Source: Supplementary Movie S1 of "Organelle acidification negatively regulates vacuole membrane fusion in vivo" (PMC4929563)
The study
The authors film vacuoles in living budding yeast when the V-ATPase proton pump is acutely inactivated, by a drug or by removing glucose, and ask how pump activity and the pump's membrane sector V0 relate to vacuole structure.

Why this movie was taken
It is one of two movies from the carbon source experiment. Cells, probably wild-type BY4741, are stained with FM4-64, a vital dye for vacuoles (white in this single greyscale panel). They are held on a concanavalin A-coated slide under constant flow of medium. Glucose medium (YPD) was replaced by galactose medium (YPGal) or, as a control, by fresh YPD; which condition this file shows is unsure, as only Movie 2 (the galactose shift) has a description available. In that experiment spinning disc confocal recording began about 10 min after the medium change, one image every 12 s. No clock or scale bar is visible in the frames supplied.

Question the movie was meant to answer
Does the number, size or arrangement of vacuoles in each cell change over time under this medium, and if so how?

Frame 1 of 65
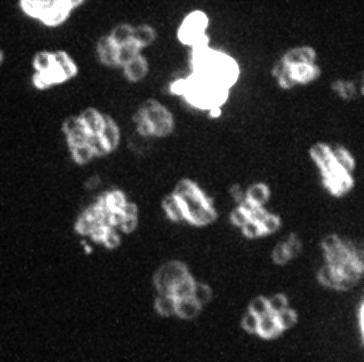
Each cluster of rings is probably the vacuole set of one budding yeast cell, and most of these cells now hold several small vacuoles pressed together rather than one large one. FM4-64 enters by endocytosis and settles in the vacuole's limiting membrane, so the membranes show as rims around unstained lumens, while the cell surface is not seen. Roughly four to eight lobes can be resolved in many cells, and the stain is strongest where neighbours touch, as expected when two membranes lie side by side. It is not stated whether each image here is one optical section or a projected stack (the companion movie is described as stacks), so lobes can hide behind one another, and outlines alone cannot show whether they are separate or connected.

Vacuole number reflects a balance between fission and homotypic fusion, the latter driven by Rab, HOPS tethering and SNAREs. The V-ATPase acidifies the lumen: its V1 sector hydrolyses ATP and its membrane sector V0 carries protons. In other work, glucose removal rapidly and reversibly uncouples many V1 sectors from V0 and inhibits the pump [PMC8264551], although in living cells 20 min in galactose released V1 subunit C but left subunit B at the vacuole [PMC11066047]. The experiment asks whether that changes the balance.

Recording probably began about 10 min after the medium change, so this multilobed state is not a true pre-change baseline and cannot identify the condition. The few saturated bodies are probably dead or overstained cells, and their vacuoles cannot be scored.

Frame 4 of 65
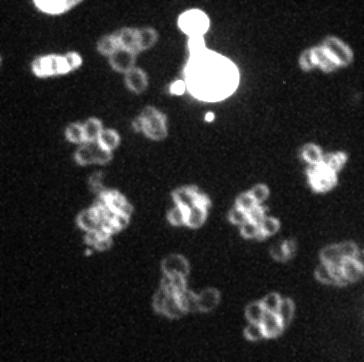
The vacuoles are rearranging within their clusters over about 36 s, with no consistent change in number or size across the cells. Most stay in contact while shifting past one another: the cluster beside the dimmer central cell goes from a packed mass to separate rounded lobes, and the dim cluster at the bottom middle spreads into a branched chain. Thermal motion, cytoskeletal forces and cytoplasmic mixing probably drive this, with tethering perhaps holding neighbours together.

In that first cluster, one elongated vacuole lies under the round ones at the second and third time points and then shows a faint partition. This could be fission, but a second vacuole passing in front of or behind it would look the same.

The cluster to the right of the large saturated body also travels outward while its neighbours hardly move, so that cell may be loosely attached, or its vacuoles may be moving inside it.

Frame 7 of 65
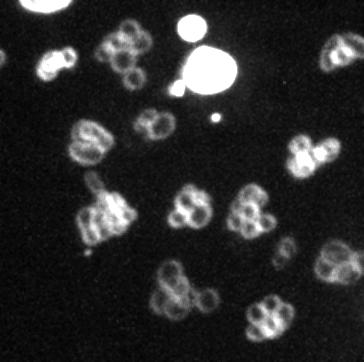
The vacuole clusters keep reshuffling over these 36 s, still without a shared trend toward fewer, larger vacuoles or toward fragmentation. In the cell left of the dim central one, the spread lobes draw back into a compact mass, and the faint partition seen earlier gives way to one elongated vacuole. That quick return weakens the fission reading and favours overlapping vacuoles moving across each other, although fission followed by refusion is not excluded.

The dim central cell now shows one larger round vacuole beside smaller ones, and the cell at the lower right edge shows a broad lobe where several rims overlapped. Fusion could enlarge a vacuole this way, but so could a change in which lobes overlap; a lasting drop in lobe count would separate the two.

The bridge between the two saturated bodies shortens and then disappears, so their stained contents are mobile or shifting out of focus. They remain unsuitable for scoring.

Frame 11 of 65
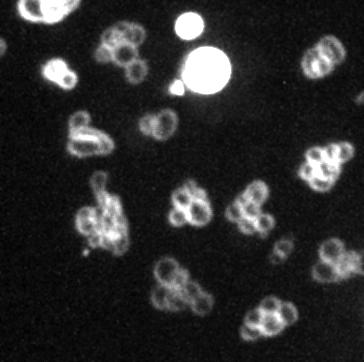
The vacuoles keep changing places over these 48 s, with no shared move toward fusion or fission. In the dim central cell, the larger round vacuole gives way to three similar lobes and then reappears beside a smaller profile. At the lower right edge, the broad lobe becomes a smaller round one within 12 s. The cell left of the dim central one opens into a broad vacuole crossed by two lobes, then shows an elongated vacuole with one small round neighbour. These quick switches weaken the fusion readings offered earlier and favour lobes that overlap differently or change shape.

The bright cluster at the right goes from a few lobes around a blurred core to about seven small ones, step by step. Fission could do this, but overlapping vacuoles spreading apart is as likely, because the core showed stacked membranes beforehand. The upper right cluster shifts back and forth as a unit, so that cell is probably rocking in the flow on a loose attachment.

The saturated body at the top edge now shows dark lumens inside bright rims, so it is probably a heavily stained vacuole cluster and not a uniformly filled dead cell.

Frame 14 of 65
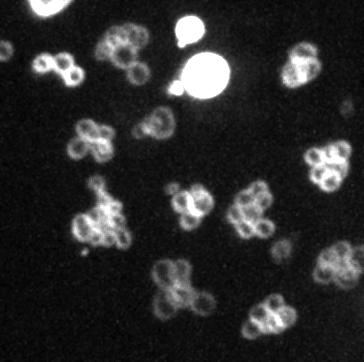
The vacuoles continue to rearrange over these 36 s, and several cells now resolve into more rounded lobes, though a shared shift toward fission is not established. In the cell left of the dim central one, the elongated vacuole gives way within about 24 s to four or five round lobes. Fission could do this, but the same cell has already switched between elongated and divided profiles, so a reversible change in shape or overlap remains likelier unless the count persists.

The overstained cell above it opens step by step from a bright mass into a chain of three vacuoles. Much of its brightness therefore probably came from stacked membranes, and it can now be scored, unlike the solid bodies nearby.

The central cluster goes the other way, showing fewer overlapping lobes plus one small, faint vacuole apart from the rest, probably partly out of focus. The upper right cluster moves and turns while keeping about three lobes, which supports rocking of a loosely held cell.

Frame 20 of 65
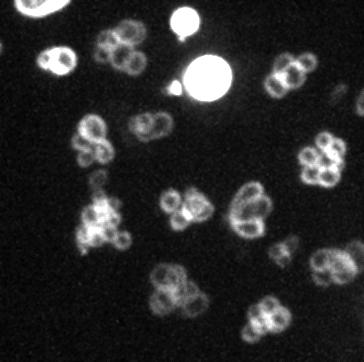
Some cells now show fewer, larger vacuole profiles, the best fusion candidates so far, but the shift is not shared. In the cell right of centre, about eight small lobes give way within 12 s to a few elongated vacuoles arranged in an arc, then to three or four broad ones. Its total membrane signal changes by only about 10% across the switch, so the lobes did not simply leave view, and they have not returned a minute later. Homotypic fusion would explain this, but so many fusions in 12 s would be fast; lobes that were already connected by narrow necks could open into one another this quickly.

The cell left of the dim central one gains a larger upper lobe over the last few time points. The overstained chain keeps three lobes until the final 12 s, then shows one large and one small; this needs to persist before it counts as fusion.

The bright right-hand cluster still holds about seven lobes, while the upper right cell unfolds from a compact stack into four. The central cluster's faint small vacuole becomes a full-sized ring, supporting the earlier out-of-focus reading.

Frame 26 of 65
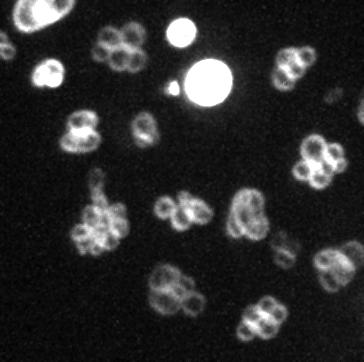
Vacuole fusion is now a stronger possibility in several cells, though the shift is still not shared. The bright right-hand cluster keeps about seven small vacuoles for some 36 s, then shows an elongated one that becomes a larger round vacuole beside about five small ones. Two joined lobes relaxing into a rounder vacuole would look like this. Its width is about 1.5 times that of its neighbours, more than the 1.26 expected from merging two equal spheres at constant volume, so it is probably flattened or took in more than two. It must persist, since overlapping lobes could briefly give the same outline.

In the cell left of the dim central one, the upper lobe stays large while the lower lobes give way stepwise to a broad compartment, leaving two or three. The cell right of centre folds through a C-shape but does not regain its eight small lobes, which keeps fusion plausible there.

The overstained chain shows three lobes again within 12 s, so its apparent fusion is not supported. The lower left mass still resolves into many small vacuoles, and the dim upper cluster keeps about five.

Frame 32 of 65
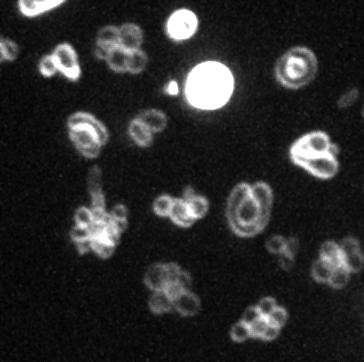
Homotypic fusion is now best supported in the bright right-hand cluster, while several other cells show vacuoles that are deeply curved or nested. The bright cluster drops from about six lobes to two or three within 24 s and does not regain them over the next 48 s. Its total membrane signal stays within about 6%, so the membrane is still in view, and lost or shifted lobes explain the drop poorly; tight overlap could still hide some. The cell left of the dim central one settles at two vacuoles, one bending into a crescent around the other. The cell right of centre stays at few vacuoles, now nested, and the upper right cell goes from about four lobes to a ring enclosing a smaller ring; nesting alone does not show fusion, since one vacuole can simply cup another.

Merging spheres without adding volume leaves excess membrane, which could make vacuoles floppy enough to cup their neighbours. Water loss could do the same, and an inner ring might instead be boundary membrane, which yeast vacuole fusion at the contact rim can release into the lumen [PMC6299085].

The response remains uneven: the lower right cluster still holds about six small vacuoles, the dim upper one about five, and the lower left mass many.

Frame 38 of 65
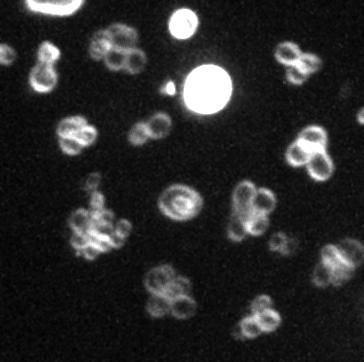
Nested vacuoles now look like a passing shape, not the end state of fusion. Three cells that held them reopen into lobes over about 72 s: the upper right cell's ring-in-ring becomes a compact mass, then three lobes; the cell right of centre unfolds within about 24–36 s into four; the cell left of the dim central one resolves into three or four. Meanwhile the central cluster goes the other way, from a chain through an elongated profile to a ring enclosing a smaller ring.

The upper right cell is back near its earlier count, so its nesting needed no net fusion. Vacuoles with spare membrane could switch between cupped and lobed forms while their lobes stay connected, without repeated fission and fusion; membrane outlines alone cannot prove this.

Net fusion remains plausible in the bright right-hand cluster, now three lobes instead of seven, and less surely right of centre, four instead of eight. The lower right cluster newly drops from about six lobes to three or four, which must persist. The lower left mass stays fragmented.

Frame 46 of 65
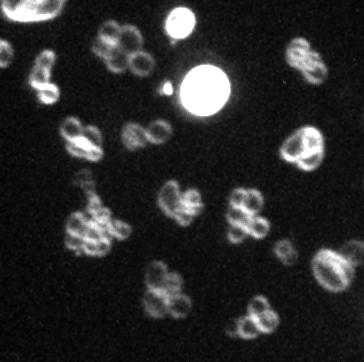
Vacuole shape stays very dynamic over these roughly 96 s, while lasting drops in number remain limited to some cells. In the cell left of the dim central one, an elongated vacuole shoots out from the compact mass within about 24 s, its tip nearly reaching the faint vacuole at the top of the lower left mass, then pulls back over the next 24–36 s into stacked lobes. Cytoskeletal pulling on a vacuole with spare membrane could do this; a vacuole segregation structure entering a bud is possible, but the quick return argues against it.

The central cluster opens from nested rings into one curved large lobe and several small ones, again showing that nesting is reversible. Right of centre, a long lobe gives way to five or six small ones, so the earlier drop there has largely reversed and probably did not reflect completed fusion.

The bright right-hand cluster keeps three vacuoles, now pressed along flattened contacts, and the lower right cluster keeps three or four, supporting fusion there; the lower middle cluster still shows about five or six. At the lower right edge, overlapping lobes become a large oval crossed by a bright partition within about a minute: a new candidate, possibly two closely apposed vacuoles. The lower left mass stays fragmented.

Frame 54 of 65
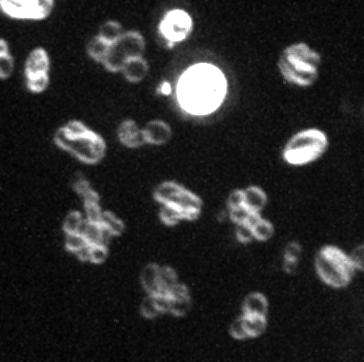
Vacuoles in the bright right-hand cluster draw together into one smooth oval, the most compact state it has reached. Its three vacuoles give way within about 24 s, and separate lobes do not return for more than a minute. A bright membrane still crosses the oval from rim to rim, so two flattened vacuoles pressed together are likelier than one, and the step from three to two could be fusion or tight packing.

The dim upper cluster now gives a more direct sign of fusion: the boundary between its two middle lobes fades within the first 24 s, leaving a shared lumen for about 24–36 s. A fold then narrows it again before it reopens, so the two lobes may be joined by a flexible neck, or still overlap.

Other vacuoles mainly change shape. In the cell left of the dim central one, they compact, bend, open into three or four lobes, then form a long vacuole cupping a smaller profile. The upper right chain folds into a rounded stack of parallel membranes in the last 24 s, as vacuoles with spare membrane could do. The partitioned oval at the right edge persists. The right-of-centre cell, the lower middle cluster with about six lobes, and the lower left mass stay multilobed.

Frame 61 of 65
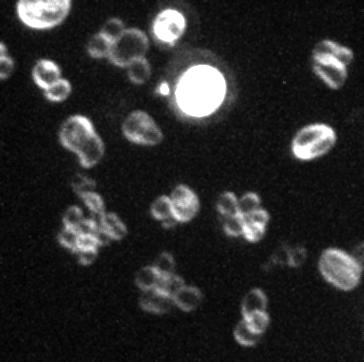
Homotypic fusion now has its clearest candidate in the dim upper cluster. The two middle lobes that shared a lumen on and off become one large, round vacuole with an open lumen, free of any fold over about the last 36 s, while three smaller neighbours stay separate. Loss of the boundary followed by rounding fits fusion, though an already connected pair relaxing would look similar.

The bright right-hand cluster stays a smooth oval and still shows two lumens divided by a bright membrane, as two tightly apposed vacuoles would. The dim central pair compacts into a partitioned oval. The cell left of it first rounds into an oval with one broad lumen, then springs back within 12 s into a bent chain of lobes, becomes two lobes, and ends as a peanut-shaped profile; such a return shows that a smooth outline need not mean lasting merger.

The overstained chain changes from two lobes to a continuous C-shape and back within 24 s, suggesting connected, flexible lobes. The upper right stack partly reopens, while the right-of-centre cell and the lower left mass remain multilobed, so the response is still uneven.

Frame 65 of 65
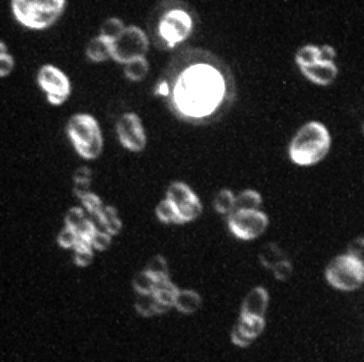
Homotypic fusion probably gains another candidate in the final 48 s. In the right-of-centre cell, the lower lobes of a five- or six-lobe cluster give way within about 24 s to one broad vacuole with an open lumen, which lasts to the end beside two small neighbours. This cell has regained small lobes before, so a reversible opening of connected lobes is still possible. The dim upper cluster is firmer: its large round vacuole persists beside three smaller ones.

Other vacuoles mostly compact. The peanut-shaped profile left of the dim central cell becomes an oval with internal membranes, so full merger there is unsupported. The right-edge oval briefly shows an open lumen, but a partition is faintly back 12–24 s later. The overstained chain folds from two lobes into one larger profile with a small knob, while the upper right stack reopens into three lobes.

Over about 13 minutes, some cells end with fewer, larger vacuoles, but the lower left mass stays fragmented. This uneven, partly reversible outcome neither identifies the medium nor shows V-ATPase state, since FM4-64 reports membrane, not pump activity or V1 attachment.

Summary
Budding yeast set their vacuole number by balancing fission against homotypic fusion, while the V-ATPase acidifies the lumen. FM4-64 shows only the limiting membranes. At 0 min (probably about 10 min after the medium change) most cells held clusters of small, touching vacuoles. For the first 3–4 min these mainly shifted past one another, and most apparent fusions or fissions reversed within a minute. From about 3 to 7 min some clusters showed fewer, larger vacuoles, notably the bright right-hand one (about seven lobes at 2 min, three by about 7 min). Cupped and nested shapes appeared and reopened, and the right-of-centre cell lost and regained its small lobes. By 10–13 min the bright cluster was a partitioned oval, and large vacuoles with open lumens formed in the dim upper and right-of-centre clusters. Comparing early and last frames, about seven of twelve scorable clusters ended with fewer, larger profiles, and a count of detectable lumens per cluster fell by roughly 40%. The lower left and lower middle clusters stayed multilobed. Vacuoles probably coalesced progressively but unevenly, with fusion and tight packing both contributing.

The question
Partly answered. Vacuole arrangement changes continually, and in many cells the profiles become fewer and larger. Frames 1, 11, 26, 35, 48 and 65 show this in the bright right-hand cluster; frames 46–65 show the large vacuole forming in the dim upper cluster, and frames 63–65 the broad one right of centre. The lower left mass remains fragmented throughout. Within a cluster the total membrane signal usually changes by only a few per cent between frames, so lobes rarely leave view, but overlap, stacking and connected lobes can still mimic fusion. Several late ovals retain internal membranes or lasted only a few frames. The companion movie starts with fewer, larger vacuoles per cell and its lumen count stays nearly flat, so it is not a matched control. Without a pre-change baseline or a known medium, the change cannot be assigned to glucose loss, V-ATPase inactivation or V0.

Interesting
1. Vacuoles bend, cup each other and reopen (frames 31–46), one cell throws out a long vacuole and retracts it within about a minute (frames 39–43), and ovals keep bright internal membranes (frames 45–65). Spare membrane, connected lobes, two flattened vacuoles in contact, or boundary membrane released into the lumen during fusion [PMC6299085] could explain this. The shape changes are clear; the cause is uncertain. Test: fast z-stacks with a lumenal dye, and photobleaching of one lobe to see whether lumens are connected.

2. Neighbouring cells under the same flow behave differently: the lower left mass stays fragmented while others coalesce. Cell cycle stage, age or differing pump state could set this. The difference is fairly certain, but that mass might contain more than one cell. Test: brightfield and bud-neck markers, with a vacuolar pH sensor and tagged V1.

3. The largest saturated body changes from an irregular mass to a smooth sphere by 2 min. From about 9 min a faint halo with a defined outer edge builds up around it, and a weaker one appears around the neighbouring saturated body near the end. The edge suggests a cell outline and not mere glare, so these could be dying cells whose dye is leaking from a swollen vacuole into the cytoplasm. Confidence is moderate for the halo and low for its cause, because saturation hides the vacuole. Test: a viability dye, brightfield and lower exposure.

